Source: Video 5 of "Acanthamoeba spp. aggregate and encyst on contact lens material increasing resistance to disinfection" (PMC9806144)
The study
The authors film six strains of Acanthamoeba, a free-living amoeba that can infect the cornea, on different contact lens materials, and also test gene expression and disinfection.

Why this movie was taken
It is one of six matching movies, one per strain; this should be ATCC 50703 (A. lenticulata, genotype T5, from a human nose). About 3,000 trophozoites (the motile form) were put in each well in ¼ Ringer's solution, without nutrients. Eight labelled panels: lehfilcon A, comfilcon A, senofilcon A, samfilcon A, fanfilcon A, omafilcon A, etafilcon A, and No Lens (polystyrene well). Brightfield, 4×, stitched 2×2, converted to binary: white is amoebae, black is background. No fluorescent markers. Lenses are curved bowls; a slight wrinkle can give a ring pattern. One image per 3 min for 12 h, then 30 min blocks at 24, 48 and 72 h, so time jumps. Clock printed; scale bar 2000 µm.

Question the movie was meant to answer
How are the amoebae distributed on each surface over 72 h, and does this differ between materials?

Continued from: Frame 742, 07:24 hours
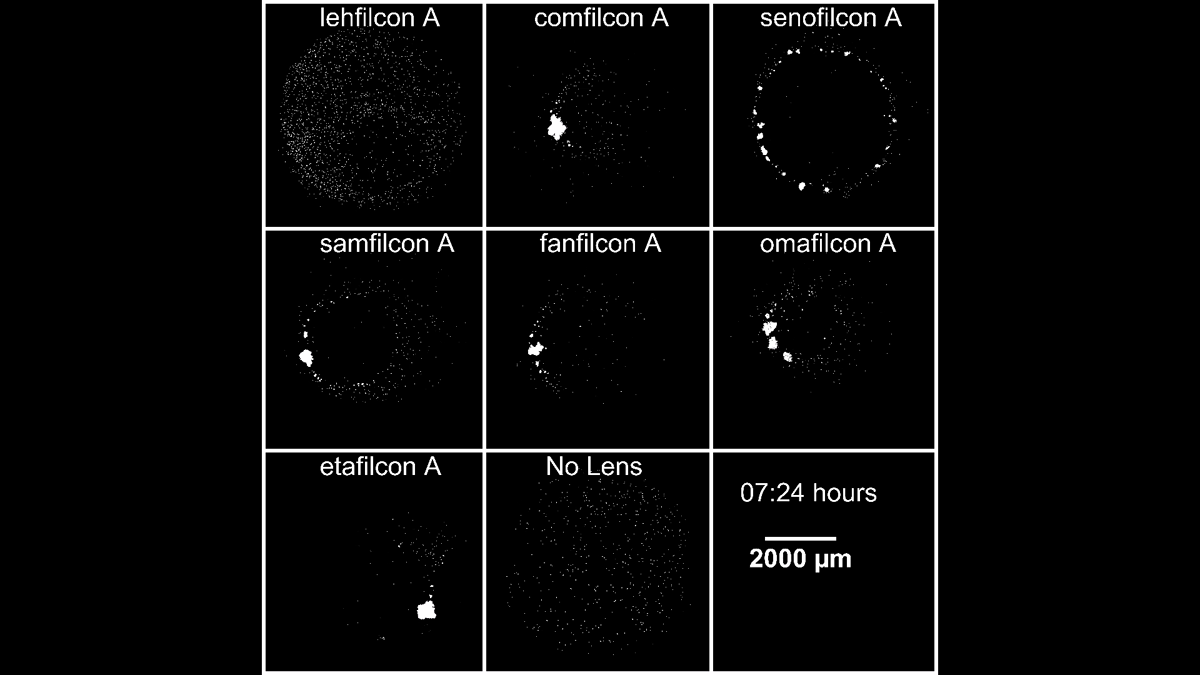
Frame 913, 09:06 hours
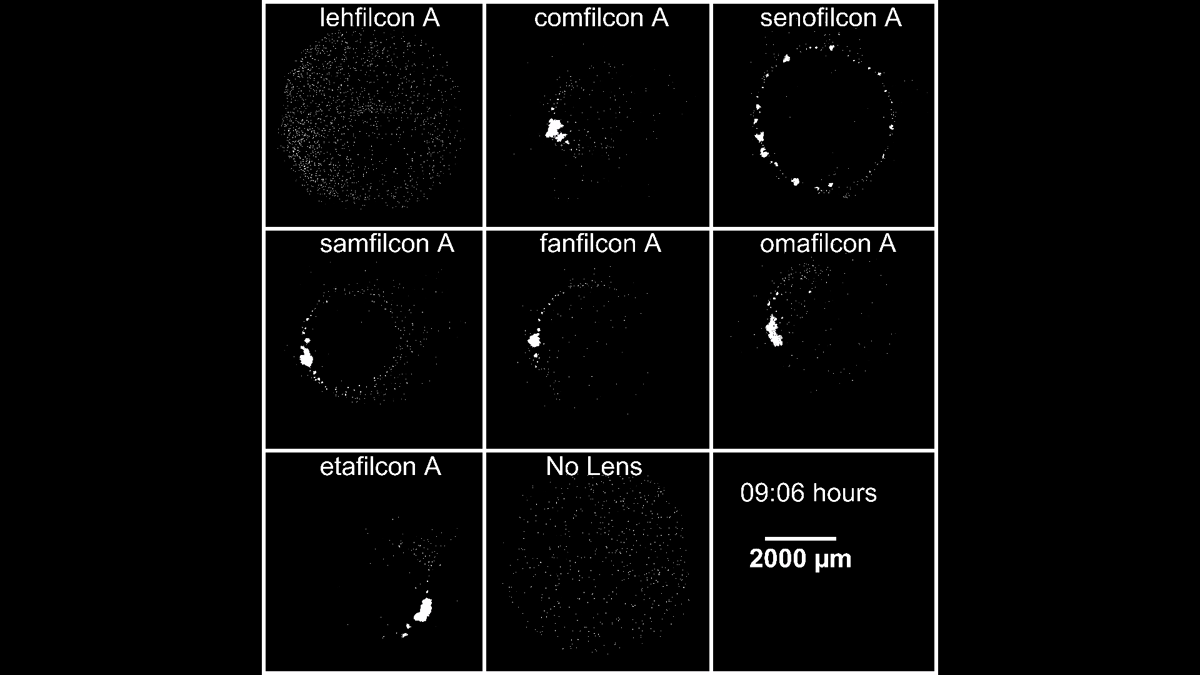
The amoebae on omafilcon A have resumed coarsening. The outlying cluster, already approaching at 07:24, closes on its neighbours, and between 07:54 and 08:06 all three join into one elongated mass about 1 mm long. My suggestion that grip or lens shape held these clusters apart therefore describes a delay at most. Fewer loose cells are detected there too, so recruitment probably continued, although some cells could have left the focal plane.

Over the same period, the remaining loose cells on omafilcon A and fanfilcon A line up along one upper arc, while fanfilcon A's main mass tightens and shifts slightly that way. Crawling could do this, but a small change in lens shape could also have moved cells and clumps together.

Etafilcon A's mass spreads into lobes and then stretches along a line, with small clumps beyond its far end; these may be arriving or breaking away. Comfilcon A's mass stays compact until 08:51, then becomes lobed. Both suggest that aggregates remain deformable groups of live cells. Lehfilcon A and polystyrene cells stay dispersed.

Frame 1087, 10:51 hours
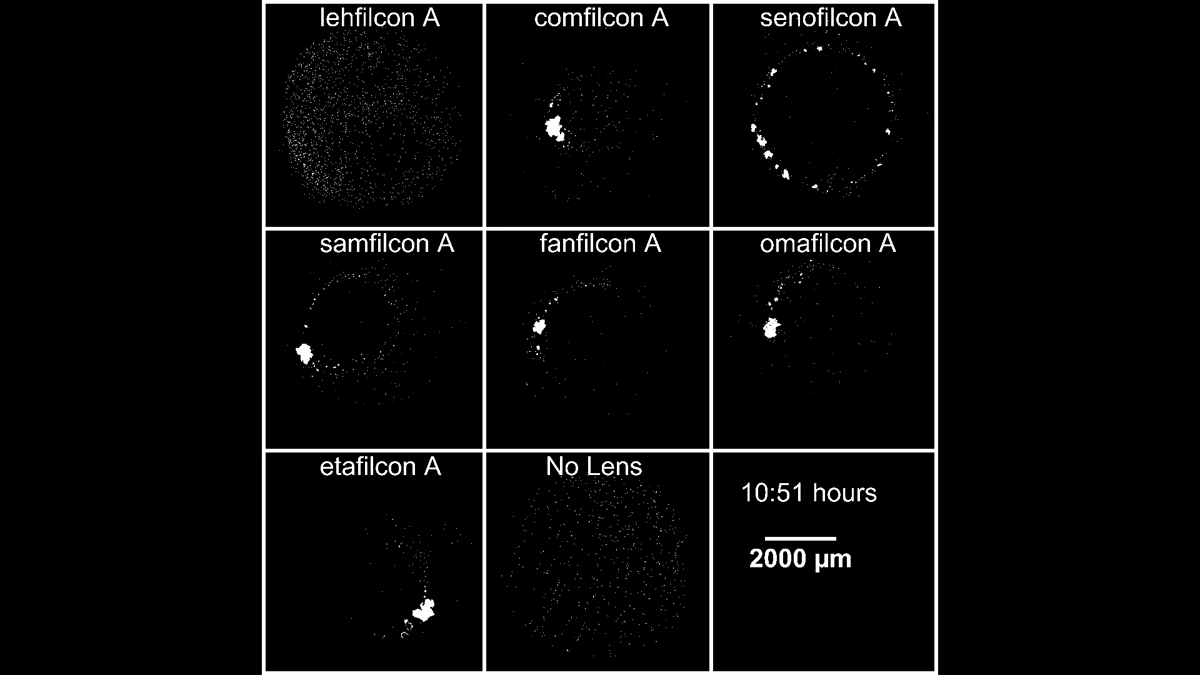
The aggregates are now being drawn along the lens as whole clumps, most clearly on senofilcon A. Clumps from the upper and lower parts of its ring drift gradually around toward the same side, several covering 300-500 µm, so the gaps I suggested would limit encounters are only slowing them. Converging from both directions points to tilt or a trough guiding loosely held clumps, though collective crawling could contribute; a few microns per minute is well below typical single-trophozoite speeds.

Omafilcon A's elongated mass pulls in its ends and is rounder by 10:51, as expected when attached cells maximise mutual contact. Samfilcon A's mass loses its close satellites, probably by absorbing them. Its lower arc of loose cells also moves inward and fanfilcon A's mass shifts further along the rim, so changing lens shape remains possible.

Comfilcon A's mass lobes and then compacts again, suggesting continued remodelling by live cells. Lehfilcon A and polystyrene cells remain dispersed.

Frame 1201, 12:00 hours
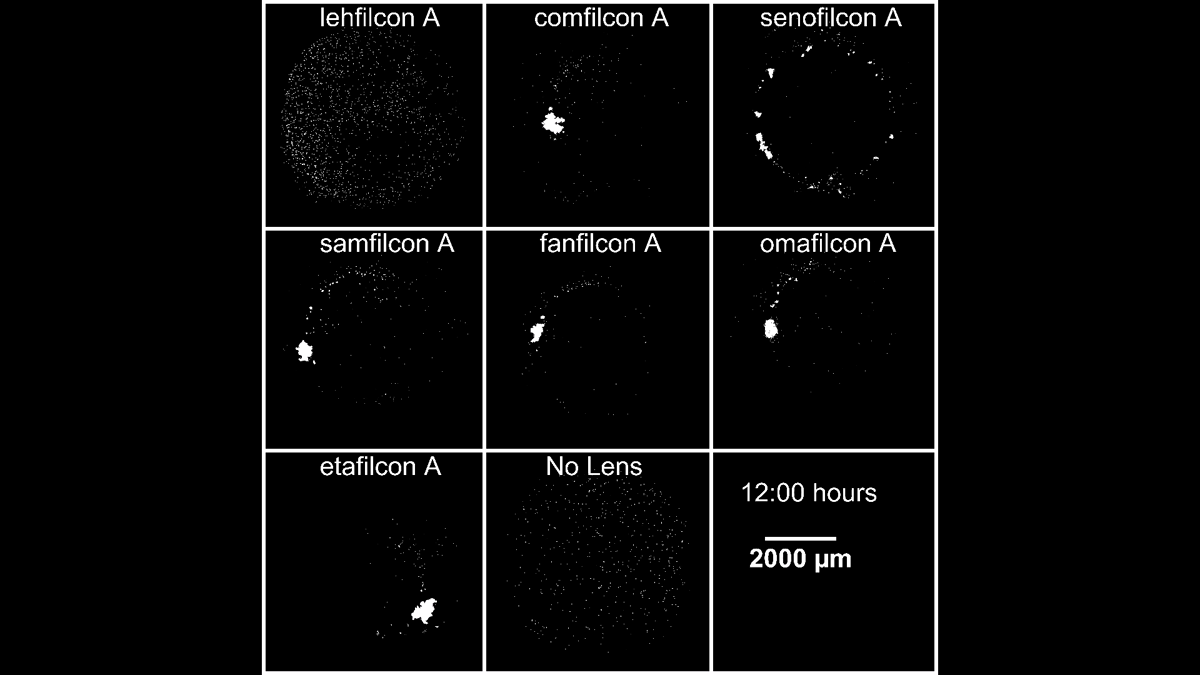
The amoebae are still coarsening by joining neighbouring clumps, most clearly on senofilcon A, where the lower clump closes on its neighbours and they form one elongated mass about 800 µm long by 12:00. Fanfilcon A's mass takes in its lower satellite only at the end, stretching toward it. Etafilcon A leaves its question open. Its small outlying clumps look hollow until 11:12, fill in by 11:15, and are largely gone by 11:21 without having moved closer, while the main mass gains only about a sixth of the area they lose. Changed focus or contrast fits that speed better than cells crawling in.

Not everything converges. One senofilcon A clump moves away from the fusing group, and the bottom one gives way to small pieces and loose cells. A single downhill pull is therefore too simple, and clumps probably can shed cells. Samfilcon A's lower inner arc disperses between 11:00 and 11:24 while its large mass persists, which suggests loose banding is more reversible than aggregation, unless the lens shifted.

Omafilcon A's mass stays a compact oval. Lehfilcon A and polystyrene cells remain dispersed after 12 hours, so the surface difference is durable on this timescale. The polystyrene cells have slowed to roughly 30 µm or less between images, about a third of their first-hour pace, so fewer new encounters are likely there.

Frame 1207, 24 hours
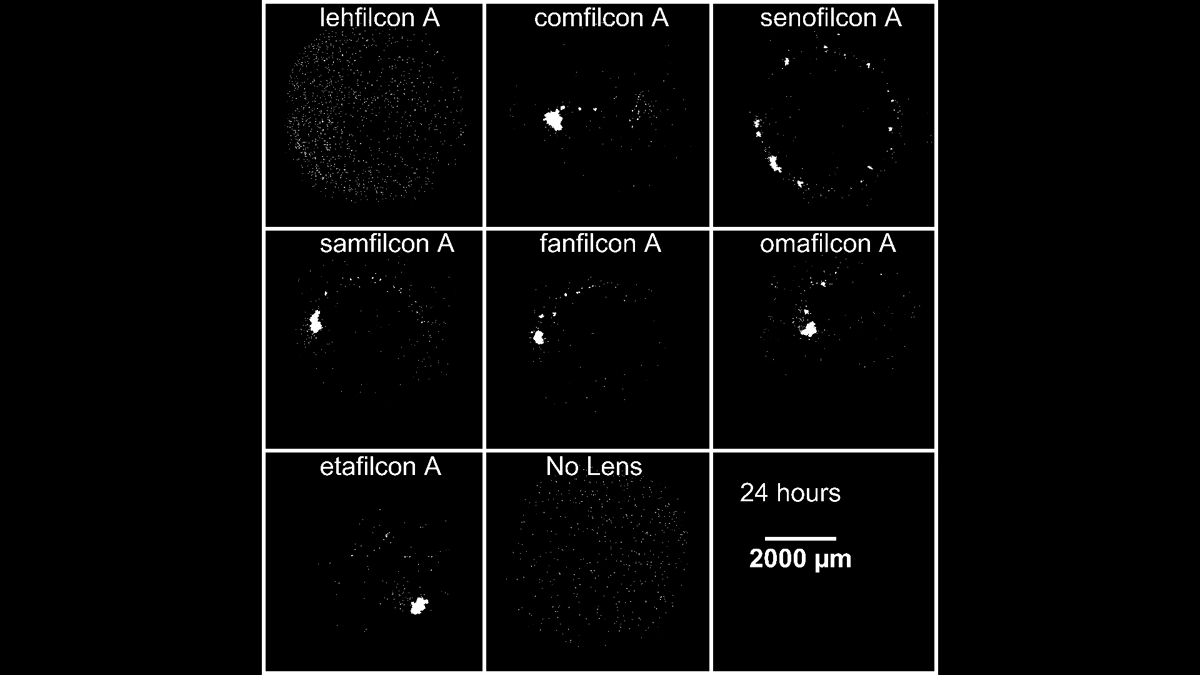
The amoebae have kept their main aggregates through the unfilmed 12 hours, so the attachments that hold them probably last about a day without food. One dominant mass remains on comfilcon A, samfilcon A, fanfilcon A, omafilcon A and etafilcon A, but each covers less area, from about a sixth less on comfilcon A, samfilcon A and omafilcon A to about 40% less on etafilcon A. The cells may have packed more tightly or piled up, or some may have left. Fewer separate cells are also detected on lehfilcon A and polystyrene, by about a fifth, so loss, death or weaker contrast probably affects every well. A halo of single cells now lies beside etafilcon A's mass and beside samfilcon A's, which could be cells leaving, arriving or both.

Masses on samfilcon A and omafilcon A lie roughly 800-1100 µm from their earlier positions. Omafilcon A's small upper clumps are displaced similarly, so lens movement could explain this as well as migration. Loose cells on comfilcon A now form a patch on the opposite side from its mass, so not all are drawn to it.

Senofilcon A still has several separate clumps around its ring, so coarsening has largely stalled there. Lehfilcon A and polystyrene cells remain dispersed. This resolution cannot show whether any cells have encysted.

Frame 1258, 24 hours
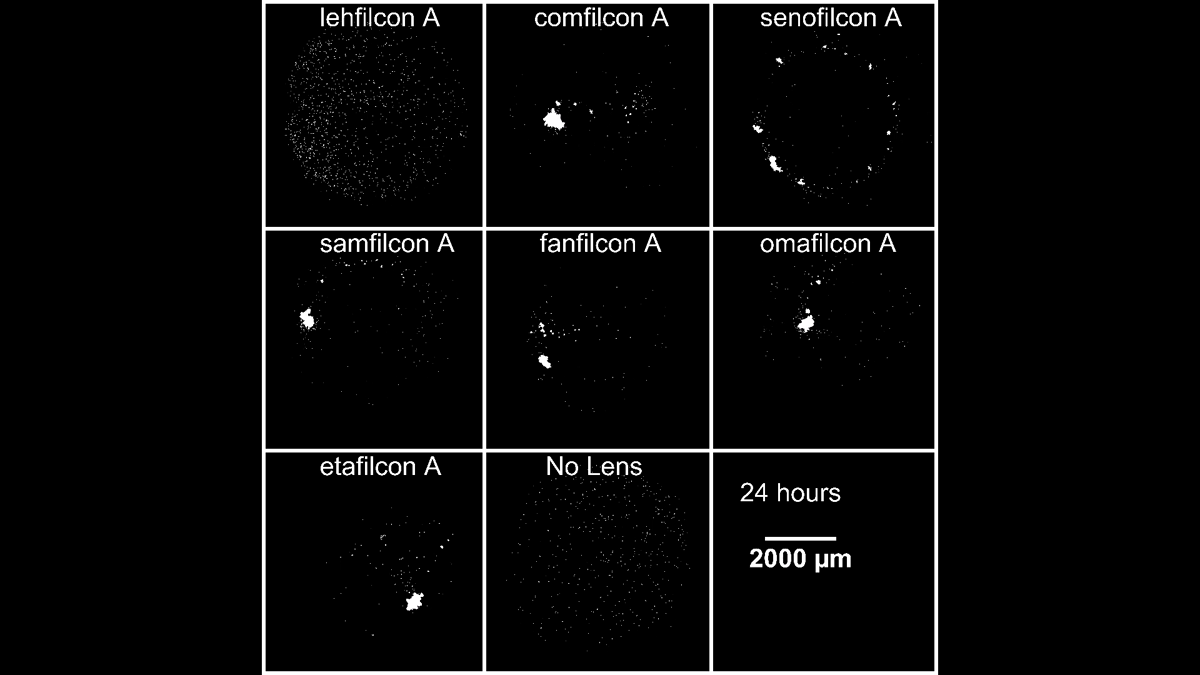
The fanfilcon A aggregate is being carried with its neighbours, probably by a change in lens shape or by fluid, more than migrating on its own. Within this block of at most 30 minutes, the mass moves about 700 µm steadily, and the arc of small clumps above it collapses the same way into a short band. Scattered cells on the far side barely shift, so the lens is not simply sliding as a whole. Samfilcon A's mass and upper arc of cells also move outward, by a few hundred micrometres. This strengthens lens movement as the explanation for the overnight displacements, though collective crawling could add to it. The masses hold together throughout, so attachments within them withstand the shift.

On senofilcon A, two neighbouring clumps fuse, so coarsening has slowed rather than largely stalled, as I wrote. Etafilcon A's halo extends further from a mass of similar size, which could be cells leaving or arriving. Lehfilcon A and polystyrene cells stay dispersed.

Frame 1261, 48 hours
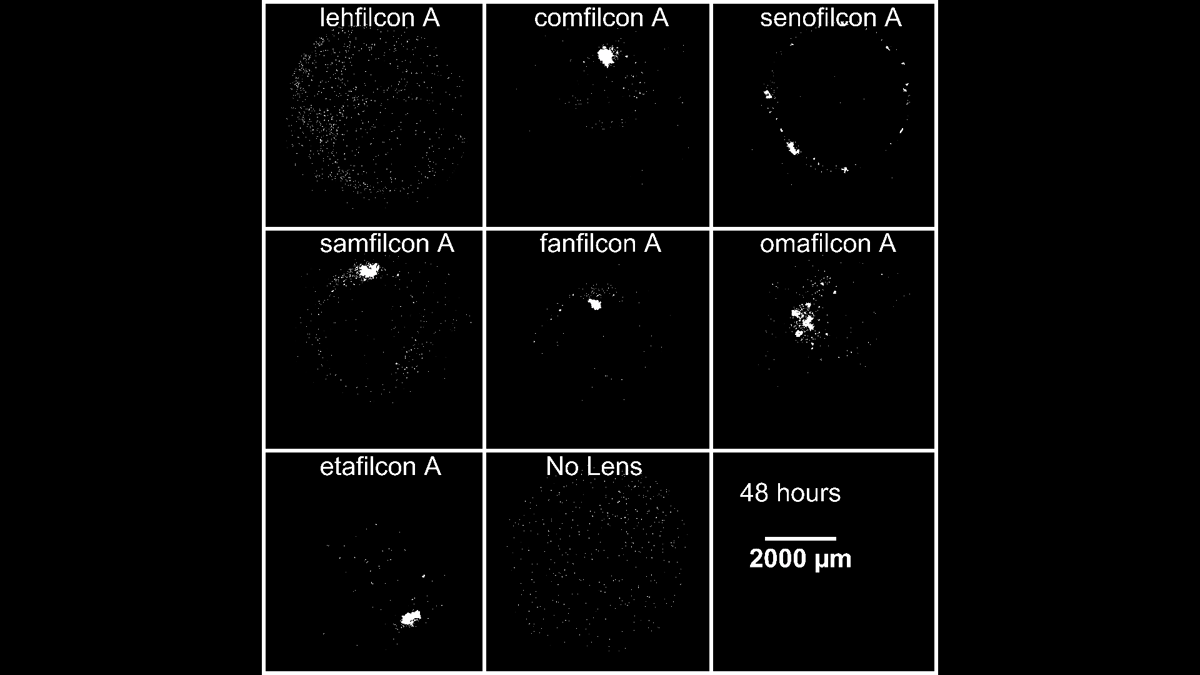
The amoebae on omafilcon A have partly come apart during the unfilmed gap: its single mass is now several clumps amid loose cells, in nearly the same place. This corrects my impression that established aggregates hold firmly. Live cells may be crawling out or weakening their mutual grip, though disturbance could also have broken the mass.

Elsewhere the main aggregates persist but are displaced. Those on comfilcon A, samfilcon A and fanfilcon A lie roughly 2 mm from their earlier positions, all shifted the same way. Such similar displacement points to lens rotation, tilt or fluid flow, perhaps during handling, more than independent migration. A tail of single cells now trails from samfilcon A's mass, while etafilcon A has lost most of its halo, so exchange with loose cells probably continues.

Senofilcon A keeps separate clumps around its ring. Lehfilcon A cells remain unclumped but are fewer and patchier, through detachment, death or changed focus or contrast. Polystyrene cells stay dispersed. Encystment is plausible by now but cannot be resolved.

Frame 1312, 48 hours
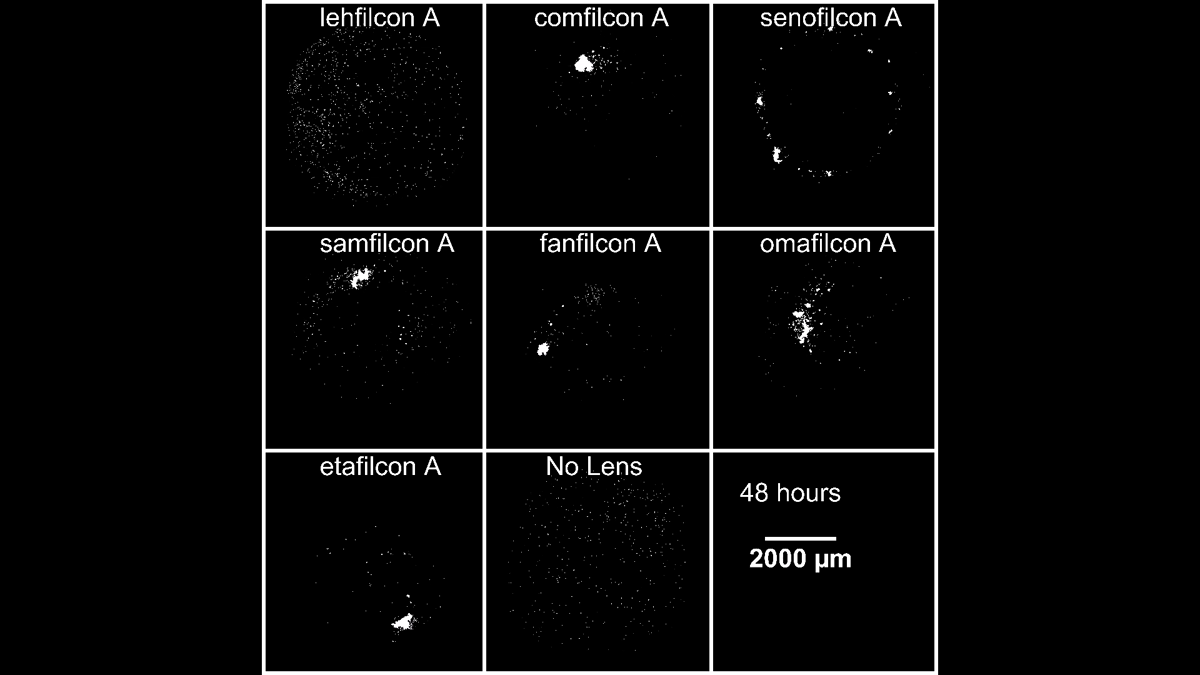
The fanfilcon A aggregate slides about 2 mm along the rim as one body, mostly in one early burst and then slowly. About 1.3 mm is covered in the first nine minutes, near 140 µm/min, several times faster than the cells crawl, so fluid or slope likely carries it. The loose cells above it stay behind, suggesting that cells in the mass hold each other more firmly than the mass holds the lens, while singles grip the surface. Elsewhere the movement is a single jolt. Within the first three minutes senofilcon A's clumps and comfilcon A's mass shift almost identically, by 300-400 µm, and even the cells in the lens-free well shift about 80 µm. The plate or stage therefore probably settled, and these cells were carried with it.

Remodelling by live cells probably continues too. Omafilcon A's clumps touch one another more and form an elongated, nearly continuous core, but the surrounding cloud of loose cells stays as wide as before, so the break-up I described is only locally reversed. Etafilcon A's small satellite closes on its mass, whereas samfilcon A's mass becomes more ragged and its ring of loose cells scatters. Lehfilcon A and polystyrene cells remain dispersed.

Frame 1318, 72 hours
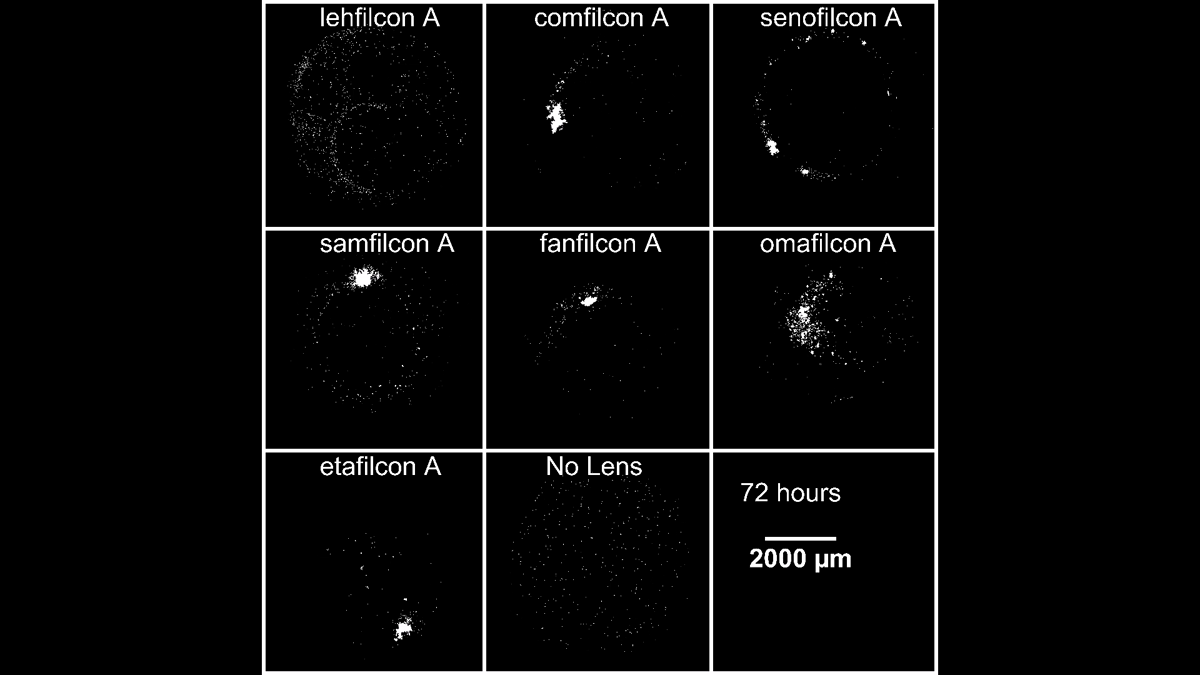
The omafilcon A amoebae have come apart further over the unfilmed day: the elongated core is now a broad cloud of single cells and small clumps around a smaller centre. The detected cells there cover about half as much area again as before, as expected if cells that were stacked or tightly packed have spread over the lens. The partial regrouping at 48 hours therefore did not last. Live cells crawling out, weakening cell-cell grip as starvation advances, or disturbance of the well could each explain this.

Compact masses persist on the other clumping lenses. Fanfilcon A's mass has gone back about 2 mm to near the loose cells it left behind, while comfilcon A's has moved about 1.7 mm along its rim in the opposite sense and samfilcon A's has stayed put. Local slope or lens movement now fits better than one shared tilt. Senofilcon A's upper side clump has given way to scattered cells, so some clumps still shed or break up.

Lehfilcon A cells now trace faint arcs, probably along lens folds, without clumping; polystyrene cells stay dispersed. Guided alignment alone thus does not produce aggregates. Encystment still cannot be judged.

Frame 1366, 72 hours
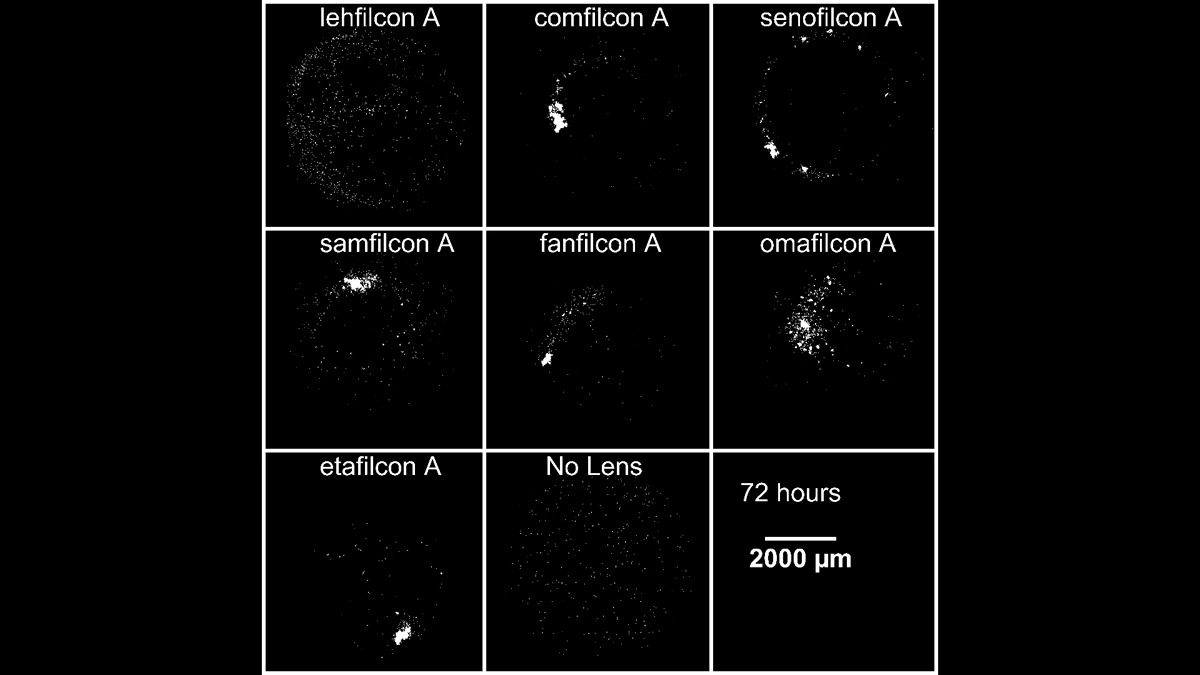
The fanfilcon A aggregate again slides about 2 mm along the rim as one body, leaving its loose neighbours behind. It repeats the 48-hour path, but more steadily, while the masses on the other lenses hardly move. Such repetition fits transport by slope or fluid during each filming session, with a reset in between, better than directed migration. Cells in the mass must hold each other more firmly than the mass grips the lens.

Omafilcon A's cloud does not draw together. Its spread stays near 630 µm, and the centre becomes smaller and rounder while fewer cells are detected around it. At this stage it is therefore dispersing or at best unchanged, which fits cells letting go of one another as much as recovery from a disturbance between blocks. On samfilcon A the mass frays and flattens while its lower band of loose cells scatters.

Lehfilcon A's inner arc dissolves into loose scatter, still denser toward one side. Crawling would explain this and would mean that many cells are still trophozoites, though a relaxing fold could also do it. This strain was reported to slow strongly after the first day yet encyst little (PMC12626805). Lehfilcon A and polystyrene cells thus end without large aggregates, while the other six lenses still carry them.

